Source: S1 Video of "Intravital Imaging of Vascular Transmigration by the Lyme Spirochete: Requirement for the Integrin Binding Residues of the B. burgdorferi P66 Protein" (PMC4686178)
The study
The authors use intravital microscopy of the peripheral knee vasculature in living mice to study how the Lyme disease spirochete Borrelia burgdorferi leaves blood vessels, and test whether particular bacterial surface adhesins have a role in it. They use Cd1d-/- mice, which lack iNKT cells, immune cells that act against the bacteria around knee vessels.

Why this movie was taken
It is part of the basic description of the imaging assay, with no adhesin mutant. A Cd1d-/- mouse received 4x10^8 infectious GFP-expressing B. burgdorferi (strain GCB726) by tail vein and was filmed under anaesthesia 24 h later by spinning disk confocal microscopy of the surgically exposed knee region. Green: GFP in the spirochetes. Red/orange: blood vessels, labelled with Alexa Fluor 555 anti-PECAM-1 antibody (endothelium). Single panel, 121 frames; the printed clock runs from 13:00:08 to 13:04:06, about 4 min, or about 2 s per frame on average. Scale bar 41 µm.

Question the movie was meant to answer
Where are spirochetes relative to the labelled vessels at this time, and what, if anything, do they do over a few minutes?

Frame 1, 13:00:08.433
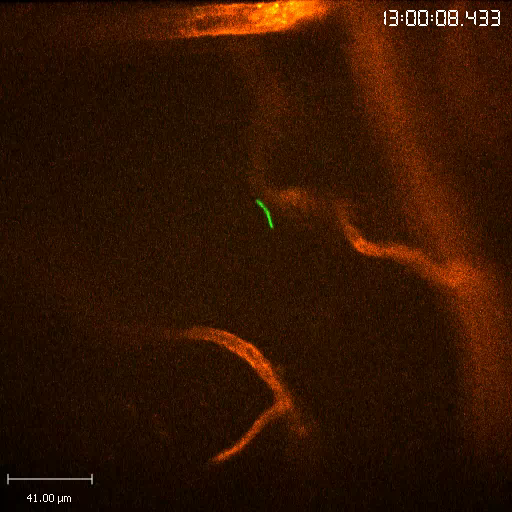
The system is the microvasculature around a mouse knee and a bacterium that can leave it. Endothelial cells, marked by anti-PECAM-1, line a wide vessel and the narrow, branching capillaries around it; the unlabelled space between them should be connective tissue. *B. burgdorferi* swims with periplasmic flagella, enclosed beneath its outer membrane, whose rotation bends the whole cell into travelling waves and can push it through dense matrix. In other work, spirochetes in blood tether to and drag along endothelium, and a minority cross it. In this Cd1d-/- mouse, the lack of iNKT cells removes one defence that would otherwise act on bacteria near these vessels. Twenty-four hours after inoculation, the movie asks where spirochetes are and whether they still move.

One GFP-expressing spirochete is in view, about 15 µm long and gently bent, a plausible length for a single intact cell. It lies in the unlabelled space, with one end within several micrometres of a capillary. That capillary is blurred and so sits at another depth, while the bacterium is sharp. The spirochete is therefore probably extravascular, although a poorly labelled vessel around it cannot be excluded from one plane. One frame cannot show motility, nor where or when it crossed.

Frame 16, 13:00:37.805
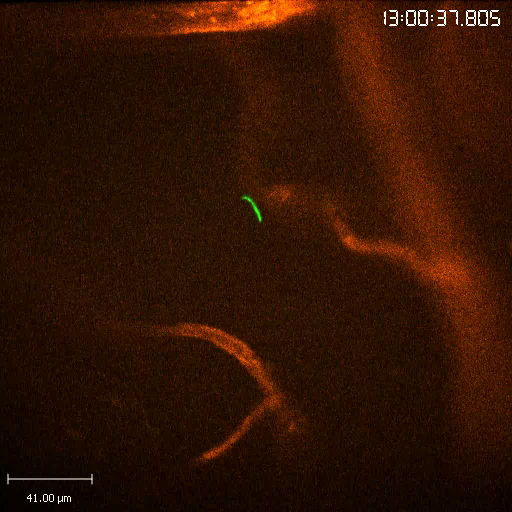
The spirochete is alive and motile: it glides forward along a curved path, then backs up along the same path. Over about 20 s its end farther from the capillary leads. The body bends into a hook and then a U as the trailing end follows by roughly 12 µm, so this is travel as well as flexing. In the next 10 s it passes back through the hook shape and overshoots its starting place by about 2 µm, its other tip beginning to curl, once the drift of the whole tissue is discounted.

Flagellar motors sit at both ends of *B. burgdorferi*, and in other work coordinated switching of their rotation reverses swimming; that probably happened here. The cell enters the bend at about 0.6 µm/s and leaves it at about 1.5 µm/s. Both are below the roughly 4 µm/s reached in culture and in mouse ear, where frequent reversals are also normal (PMC2408724). The retraced curve suggests that surrounding matrix confines the cell. Steady blood flow would not carry it out and back, which strengthens the extravascular reading without proving it.

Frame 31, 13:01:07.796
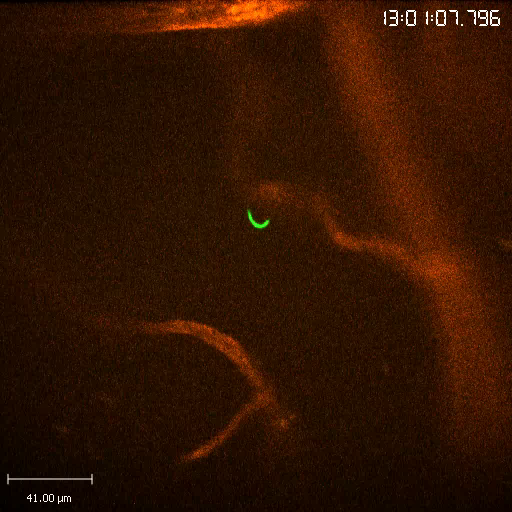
The spirochete keeps exploring locally by shuttling back and forth. For about 8 s one end leads, curling into a hook until nearly half the body is bent, and the cell slows almost to a stop there. It then reverses, straightens and continues past its previous position with the opposite end leading, which turns toward the blurred capillary and again forms a U. With tissue drift subtracted, this second run covers a little over one body length in 22 s, at about 1 µm/s while the body straightens and 0.5 µm/s as it bends again.

Each end can lead and the rest of the body follows, as expected if the flagellar motors at the two poles switch direction together. Because both ends travel, the cell is not anchored by one end. The hook straightens as its end is drawn back, and the new bend starts at the advancing tip and takes in more of the body. This probably reflects steering around matrix fibres, though active flexing could contribute. The spirochete stays in focus outside any resolved vessel and does not visibly cross an endothelial wall.

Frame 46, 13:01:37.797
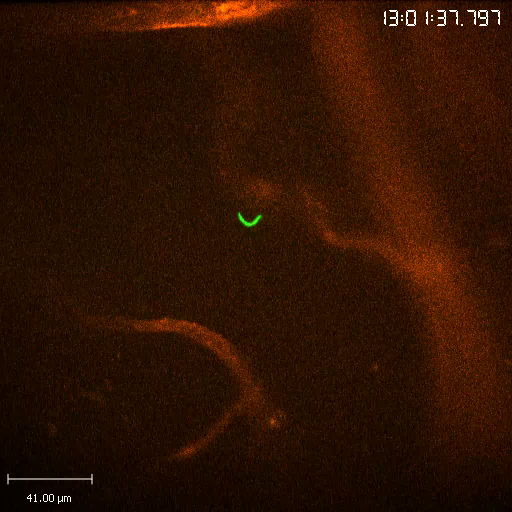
The spirochete is still shuttling, and it slides through a bend that stays in one place in the tissue. For about 6 s the end nearer the blurred capillary leads, pushing out of the U and flattening into a shallow S. The cell then reverses and passes back through the U, covering about 11 µm in 6 s at nearly 2 µm/s, its fastest leg so far. It emerges nearly straight and pauses for a few seconds. By 13:01:28 it is advancing again, re-forming first a hook and then a U, at less than half that speed.

Relative to the drifting vessels, the base of the final U sits almost where the earlier one did. A bend that the cell keeps entering and leaving at the same spot favours a curved path set by the surrounding matrix, perhaps a gap between fibres, over spontaneous flexing, though the fibres are unlabelled. Coordinated motor reversals probably drive each turnaround. The result is vigorous movement with almost no net progress, and the cell does not visibly enter or cross a vessel.

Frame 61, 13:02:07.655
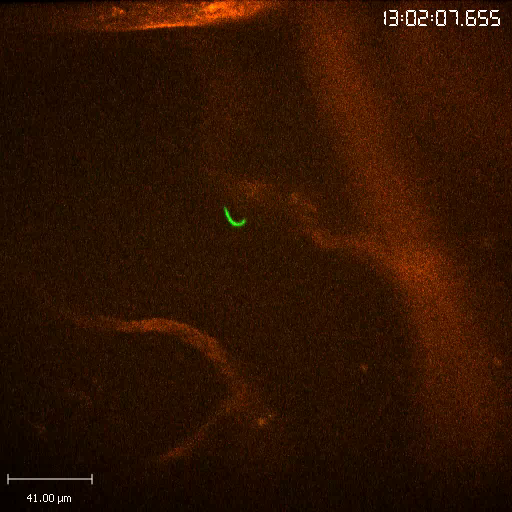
The spirochete completes another out-and-back run along the same curved route, using bends at both ends of it. The end farther from the blurred capillary leads out of the U, and the body straightens over about 9–10 µm in 6 s, roughly 1.6 µm/s. It then slows to about 1 µm/s and halts for some 4 s as the leading tip curls the opposite way. This second bend lies on the stretch where the same end hooked at 13:00:40–13:00:46. By 13:01:57 the cell is backing up. The tip unbends as it is drawn back, and the other end re-enters the original curve, forming a hook and then a J at about 0.8 µm/s.

After tissue drift is subtracted, this bend sits within about 1–2 µm of the earlier U, further support for a path imposed by unlabelled matrix. The slowing before reversal may mean that the tip met resistance, although a motor switch alone could also turn it around. Net displacement remains small, and the spirochete makes no visible vessel crossing.

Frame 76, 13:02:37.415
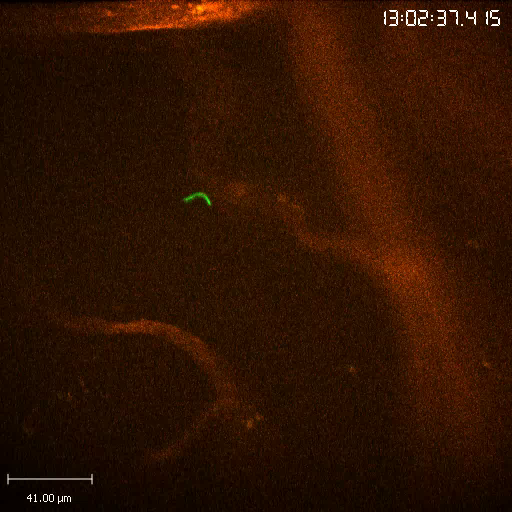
The spirochete leaves the U at its highest speed yet and runs the whole length of its track into the second bend. For about 16 s the end nearer the blurred capillary leads slowly (about 0.5 µm/s), stalling for several seconds in the U before reaching a shallow S. After 13:02:23 the cell reverses and speeds away. It covers about 11 µm in 4 s, nearly 3 µm/s, then continues at about 1.4 µm/s, some 26 µm in 14 s altogether.

The body straightens out of the old U and then arches fully into the second bend, where earlier runs had stopped. After tissue drift is subtracted, the leading tip has passed the farthest point of those runs by only about 2–3 µm, so the cell is mostly reusing known ground. If matrix stopped the tip there earlier, it was a passable obstacle rather than a dead end, and repeated reversals may let the bacterium probe for gaps. The fast exit after a slow entry suggests that pushing into a bend meets more resistance than backing out of it, or that elastic recoil helps the exit. The slightly dimmer leading end may be changing depth; no vessel crossing is visible.

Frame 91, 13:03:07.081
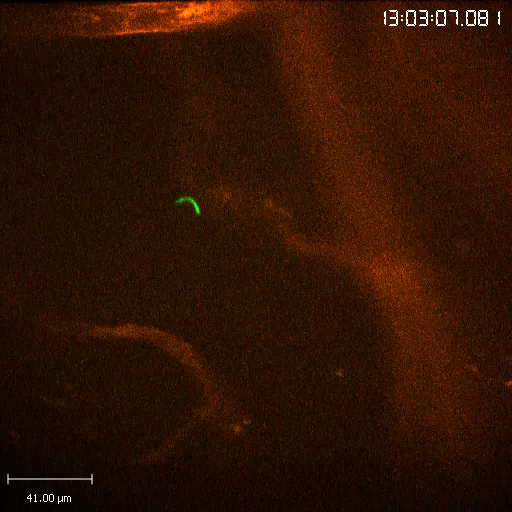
The spirochete now breaks new ground past the second bend, then gives it back. For about 10 s the end farther from the blurred capillary keeps leading, carrying the cell some 8–9 µm onward at roughly 0.9 µm/s. The body leaves the arch of the second bend, and a third bend of opposite sense forms just where the tip had been. By 13:02:51 the cell is backing up at about 0.7 µm/s through a shallow S. It then stalls from about 13:02:59 to 13:03:05, with the opposite end at the far side of the second bend, before moving on at nearly 2 µm/s into an arch that follows the same curve as before, about 3 µm farther back along the track.

The third bend stays within 1–2 µm of one spot in the tissue as the body slides through it. Matrix probably imposes a winding channel here too, with coordinated motor reversals driving the cell back and forth along it. The spirochete is dimmer on this outer stretch, which may therefore lie at a slightly different depth. The stall before a fast run suggests a locally tight passage, but a pause in motor drive would look the same. The spirochete still crosses no visible vessel wall.

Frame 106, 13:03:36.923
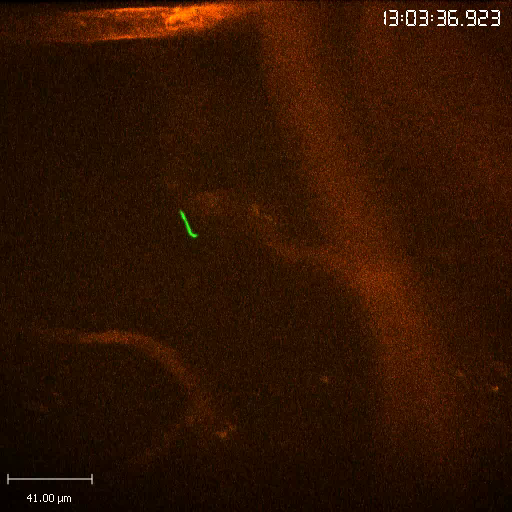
The spirochete abandons the outer stretch and returns along its winding track, but at the end of the straight run its tip now turns more sharply than before. With the end nearer the original U-bend leading, the body slides out of the second bend at nearly 2 µm/s and straightens, covering about 10 µm in 10 s. As the tip curls into a hook it slows, and from 13:03:23 to 13:03:27 it makes almost no net progress. It then reverses, pulling out of the hook by about 5 µm, mostly within 2 s. After a pause of about 4 s it has begun to curl back in by 13:03:37.

The hook starts within about 2 µm of the base of the earlier U, yet its radius is only about 2 µm, against about 3.5 µm before, and its tip lies some 2 µm inside the old track. The path is therefore not rigidly fixed. The tip may have found a side gap, the matrix may have shifted, or the cell may be flexing against an obstacle. As in earlier passes, the cell slows on entering a bend and leaves it quickly, at either end of the track, as expected if a leading tip must push its way round and the exit retraces open ground or uses elastic recoil. Reversals probably still reflect coordinated motor switching. No vessel crossing is visible.

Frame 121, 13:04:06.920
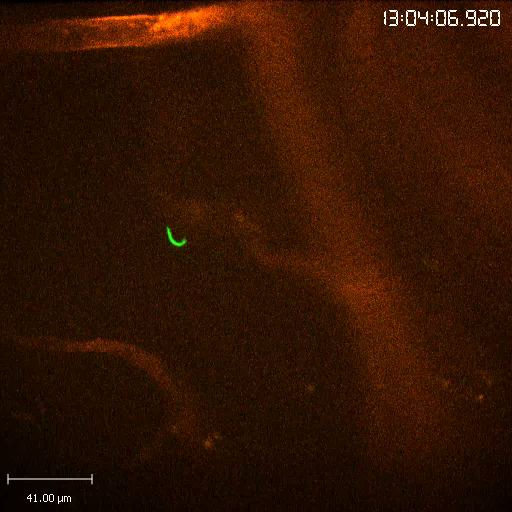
The spirochete pushes its tip along a new route, toward the blurred capillary, then backs out and ends the movie still motile beside that vessel. The end nearer the capillary leads from hook into a U at about 0.8 µm/s, but this U is much tighter than the earlier ones, with a radius near 2 µm. Its tip then bends the other way into a steep S. From 13:03:51 to 13:03:57 the cell barely moves. It then advances again, the tip gaining about 4 µm by 13:04:01, until the trailing end has slid into the base of the U. By 13:04:03 it has reversed, and it backs out at about 2 µm/s into a widening hook.

After drift correction the cell still turns within about 2 µm of the old bend, but the new limb runs 4–6 µm away from the one it used before. The tip comes within about 2 µm of the projected edge of the blurred capillary, compared with 7–8 µm on earlier passes. Matrix probably guides the cell without locking it to one channel: repeated reversals may have let it find or open a branch. The capillary lies at another depth, so contact cannot be judged, and no entry or crossing is visible. Over four minutes this bacterium is probably extravascular and explores locally, with little net travel; when it left the blood was not captured.

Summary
*B. burgdorferi* swims by rotating periplasmic flagella, which bend the whole cell and push it through matrix. In this Cd1d-/- mouse, 24 h after inoculation, one intact spirochete about 14–15 µm long lies beside a blurred, PECAM-1-labelled capillary, in space with no resolved vessel. From 13:00:08 to about 13:02:23 it shuttles between a U-shaped bend and a second bend about one body length away, either end leading. It then leaves the U at nearly 3 µm/s, runs through the second bend and into a third, and by 13:02:51 is backing up. From about 13:03:21 it is back at the U but turns more tightly there, and by 13:03:51 its tip has entered a new limb nearer the capillary. It backs out from about 13:04:01.

Coordinated motor reversals probably drive the turnarounds. Unlabelled matrix probably guides the path, because most bends repeat within about 1–2 µm after drift correction, although the last excursions leave the old route. Excursions reach about two body lengths, but the cell ends almost where it began.

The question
The movie answers this partly. The one visible spirochete is probably extravascular, usually 7–10 µm from the projected edge of a capillary, and it stays outside any resolved vessel throughout. It is alive and motile, moving back and forth with little net travel. Frames 13:01:07 and 13:02:07 show nearly the same U; 13:03:07 shows the body arched in the second bend; 13:04:06 shows it backing out of the new limb.

Motility is clear. Location is less certain, because this is one optical plane, the nearest capillary is out of focus, and vessel labelling fades or shifts in focus. Back-and-forth movement alone does not settle it, since spirochetes part-way through a vessel wall also move this way (PMC2408724). No crossing is seen. A companion movie shows another spirochete shuttling along a straight line, but two bacteria cannot show how most behave.

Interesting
1. *The cell reuses bends, then takes a branch.* For three minutes it retraces one track; in the last 45 s it turns with a radius near 2 µm instead of 3.5 µm and its tip moves 4–6 µm off the old limb. It may follow gaps between collagen fibres, or open its own. I am fairly confident that the surroundings guide it, but not what forms the path. Second-harmonic imaging of collagen with 3D tracking would test this.

2. *Bends are entered slowly and left quickly.* The cell usually moves into either main bend at about 0.5–0.8 µm/s and out at about 1.5–1.8 µm/s. Resistance at the advancing tip, or elastic recoil, could explain this. Resistance might also trigger reversal: in *Leptospira*, putting one end of the cell into gel makes reversals more frequent (PMC7434897). My confidence is moderate for resistance and low for triggering. Faster imaging, and chemotaxis mutants with altered reversal, in gels of known pore size would help.

3. *The spirochete stays beside the capillary and finally points toward it.* Its tip comes within about 2 µm of the blurred edge at 13:03:51–13:04:03. It could be trapped, weakly held by adhesins, attracted by local cues, or there by chance. My confidence in any cause is low. Hour-long z-stacks with a plasma dextran and a lymphatic marker would confirm its compartment, and comparing adhesin mutants would test retention.

